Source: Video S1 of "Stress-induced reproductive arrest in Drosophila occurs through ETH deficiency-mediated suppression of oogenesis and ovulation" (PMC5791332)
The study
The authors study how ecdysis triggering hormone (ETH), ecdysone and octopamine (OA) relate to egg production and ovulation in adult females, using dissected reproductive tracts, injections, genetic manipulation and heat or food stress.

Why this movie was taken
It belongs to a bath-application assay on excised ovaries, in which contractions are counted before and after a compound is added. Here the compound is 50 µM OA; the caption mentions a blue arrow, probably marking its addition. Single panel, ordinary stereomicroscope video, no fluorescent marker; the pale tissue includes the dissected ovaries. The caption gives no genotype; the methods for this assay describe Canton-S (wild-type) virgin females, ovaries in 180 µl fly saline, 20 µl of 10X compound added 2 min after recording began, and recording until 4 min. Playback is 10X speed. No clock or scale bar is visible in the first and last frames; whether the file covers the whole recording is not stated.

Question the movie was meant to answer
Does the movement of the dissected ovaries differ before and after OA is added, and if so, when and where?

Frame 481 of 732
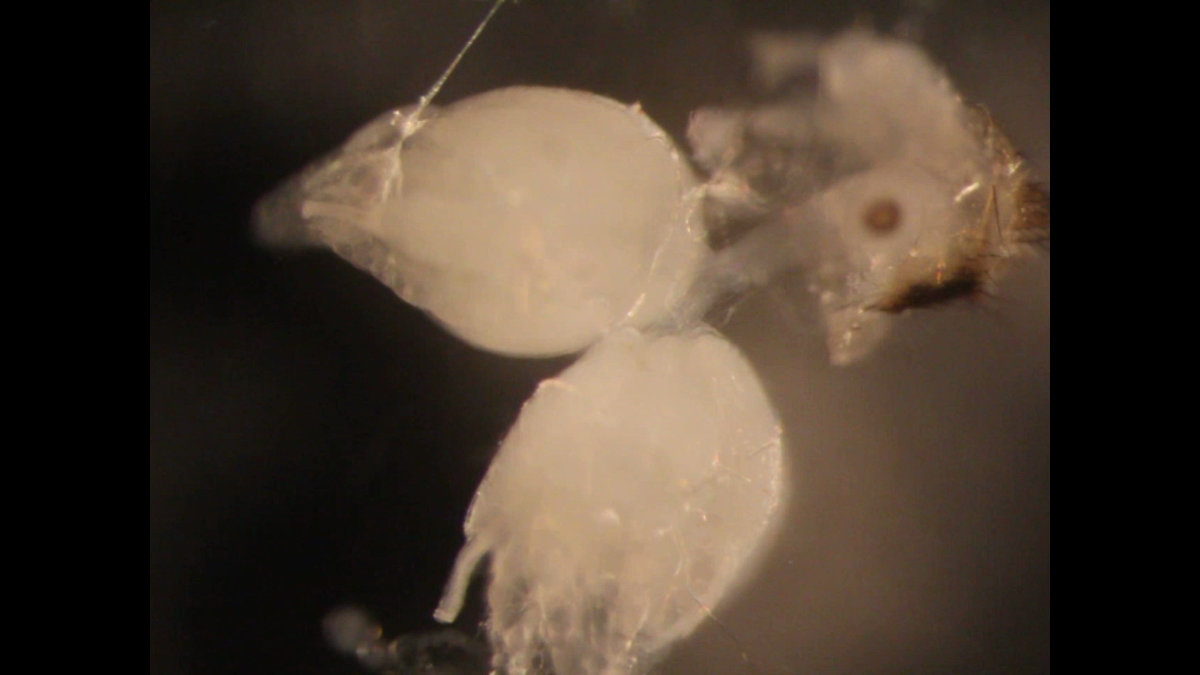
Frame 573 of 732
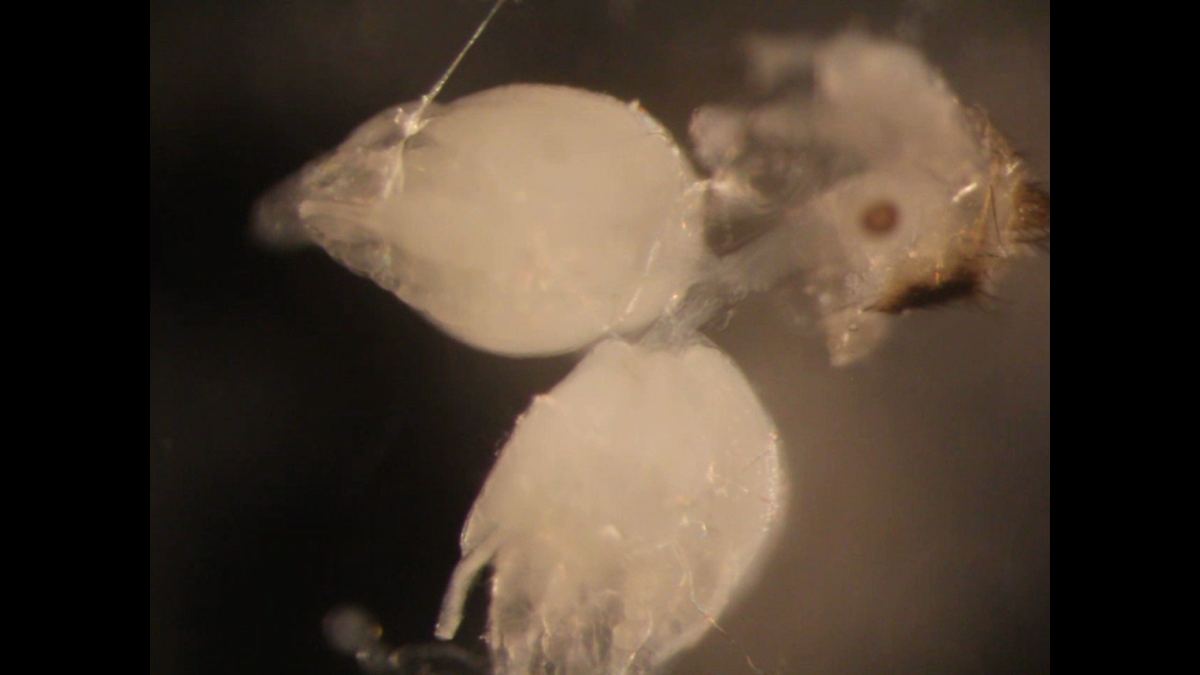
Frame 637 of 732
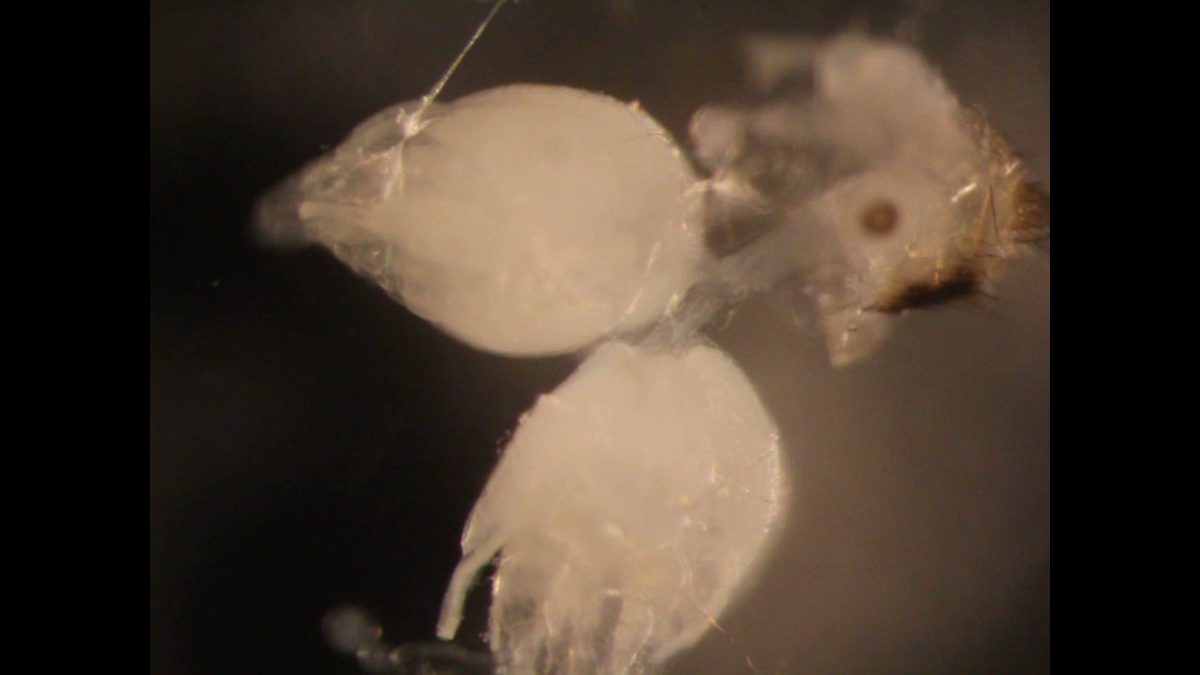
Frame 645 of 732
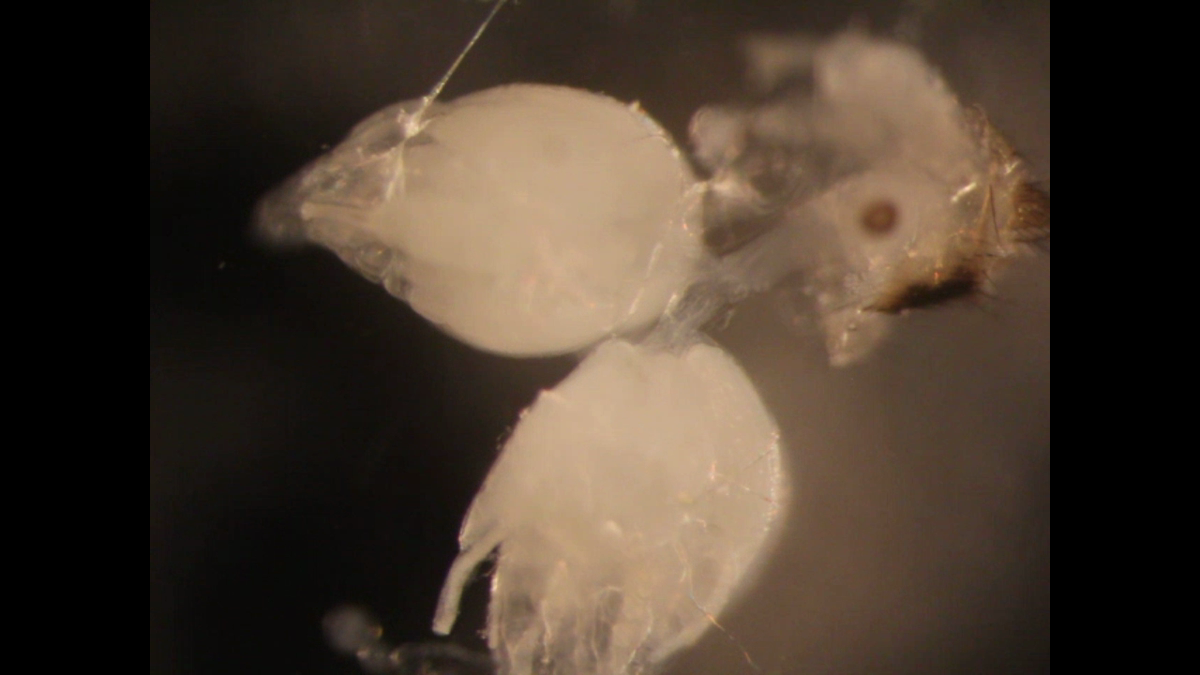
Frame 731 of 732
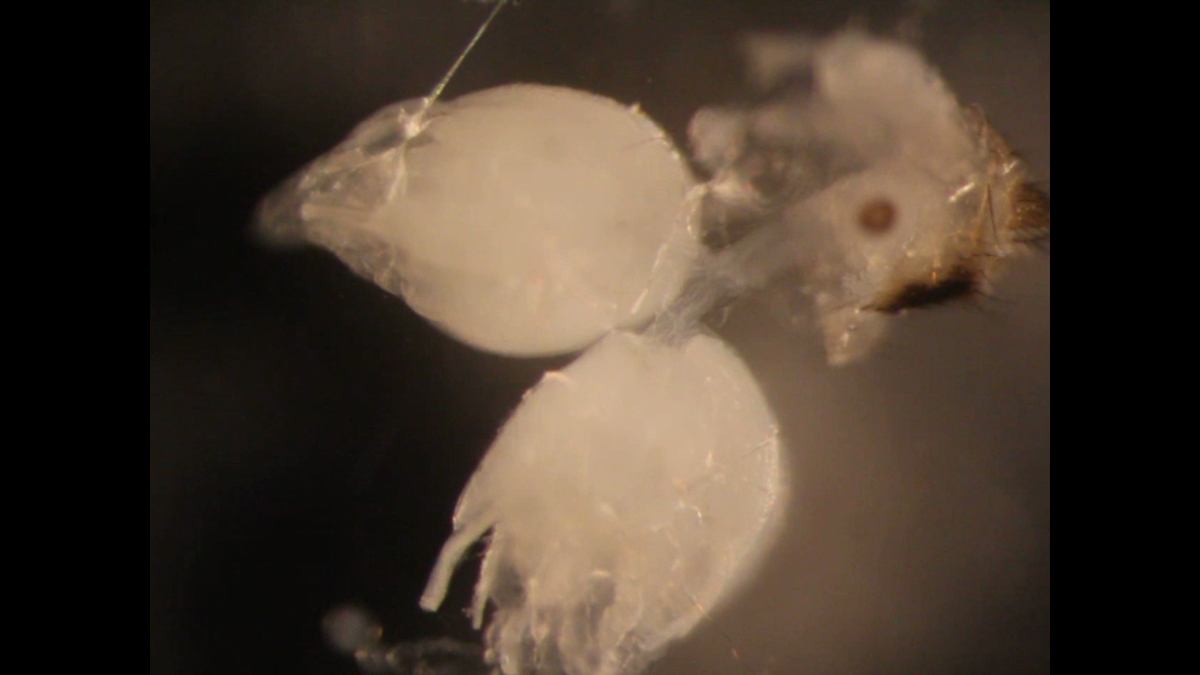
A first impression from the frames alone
Strong pulls are confined to one of two ovaries sharing the same bath. Seen: large, fast, reversible pulls occur only in the splayed ovary. The tapered ovary is nudged by them but makes no matching squeeze, while its own ovarioles stay locally active. Inference: the two peritoneal sheaths are not synchronised through the shared oviduct, so each ovary may have its own burst generator. Alternatively the opened sheath lets drug in faster or frees the ovary to move, or the tracheal thread on the tapered ovary restrains it. A summed count per preparation would hide this side-to-side difference.

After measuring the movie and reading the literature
Both ovary bases tighten when one ovary jerks
In one dissected fly preparation, the jerks after octopamine look confined to one ovary, but on most measured pulls the bases of both ovaries and the bridge between them shorten together, and the freer ovary is carried along.

The decisive question is whether the ovary that moves is the only one that contracts. It is not, but neither can I show that it is merely towed.

The visible pulls are real. From frame 477 the splayed ovary is jerked repeatedly, with 15 peaks of 5-13 px in junction position, against 1-2 px excursions earlier. Background debris stays still. Its landmarks move about 13 px per pull. So the first reader's description of the displacement holds.

The claim that the tapered ovary makes no matching squeeze fails. I compared rest and pull frames in 13 pulls, with 32 quiet pairs as a control. Using landmarks on the tapered base only, it shrank beyond every quiet pair in 13 of 13 pulls at two of three patch sizes (about 3.2-3.4%), and in 10 of 13 at the smallest. Across its trachea and edge it shortened about 14% in 13 of 13. The tapered body hardly changed, which explains why stills look passive.

The same fair test also weakened my first alternative. An earlier measure suggested the splayed ovary was almost rigid, but it compared a whole ovary with a local region that included the bridge. Measured alike, the splayed base shrank 2.4-2.7%, in 11 or 13 of 13 pulls, and less clearly (7 of 13) at the smallest patch size. The bridge shrank about 4%. The tapered base exceeded the splayed base in 11 or 13 of 13 paired pulls, but only by 0.6-0.9 percentage points.

The best-supported account is joint shortening of both bases and the bridge, with the freer ovary swung by it. A source mainly at the tapered base and bridge remains possible. That the shortening is active muscle, and that the thread or bulk restrains the tapered ovary, is untested. Tilt could mimic strains this small, and frames about 0.67 s apart hide which part leads.

This removes the movie's support for separate burst generators. The other movies do not settle it: one OA calcium preparation looks uneven (r 0.33), one ETH preparation is in step (r 0.85), and both are mixed with motion.

The source paper reports basal bursts after octopamine without a described split by side. Middleton et al. reported basal sheath bursts, association with oviduct contractions and confounding mechanical pulls. What is left is a caution from one preparation: displacement and contraction need not be in the same ovary. Full-rate recording before and after cutting the lateral oviduct and the thread would test it.

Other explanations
1) Tapered base/bridge contracts, splayed base is passive. For: tapered strain exceeds splayed in 11/13 or 13/13 paired pulls, and landmarks converge on the tapered base and bridge. Against: the splayed base narrows 2.3-2.7% in most pulls (11/13 at half-width 16). About 0.35. 
2) Splayed ovary alone bursts (first reader). For: it moves most, and its base shrinks. Against: tapered base shrinks in 13/13 pulls and at least as much; the junction moves away from the splayed ovary. About 0.04. 
3) Common oviduct pulls. Against: its length to the uterus is unchanged (-0.01%) and it moves towards the tapered base. The lateral oviduct is not excluded. About 0.03. 
4) Passive indentation of the tapered base, or out-of-plane tilt. For: 2D only. Against indentation: trachea moves towards the contact and the upper edge moves inward. About 0.03. 
5) Stage shake, focus or pipetting. Against: stationary debris; onset about 110 frames after the disturbance. Under 0.01. 
Tether or opened sheath as the reason for unequal displacement: plausible, untested.

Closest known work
PMC1526757 (Middleton et al. 2006; passages opened). Same: bursts of sheath contraction most easily recorded at the ovary base; oviduct contractions often associated with those of the sheath; mechanical coupling pulls organs about, so the authors removed spermatheca and uterus; octopamine raises sheath contraction amplitude. Differs: I found no paired comparison of the two ovaries. Left as new: only that, in one OA-treated pair, visible displacement is strongly one-sided while basal shortening is on both sides. PMC5791332 (source, passages opened): basal bursts after OA, not split by side. PMC10917510 and PMC4608792: seen in search results only, not opened.

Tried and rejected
My own first conclusion, that the splayed ovary is mostly a passenger, was narrowed: the -7.7% versus -0.4% contrast compared a local base that included the bridge with a whole ovary. Matched local sets cut the contrast to about 3.3% versus 2.5%. Dense optical flow (-16%) is unreliable at the overlapping edge and in featureless background. Frame differencing cannot separate transport from shortening. Long tracks slipped before OA. S3/S4 traces are confounded by motion.

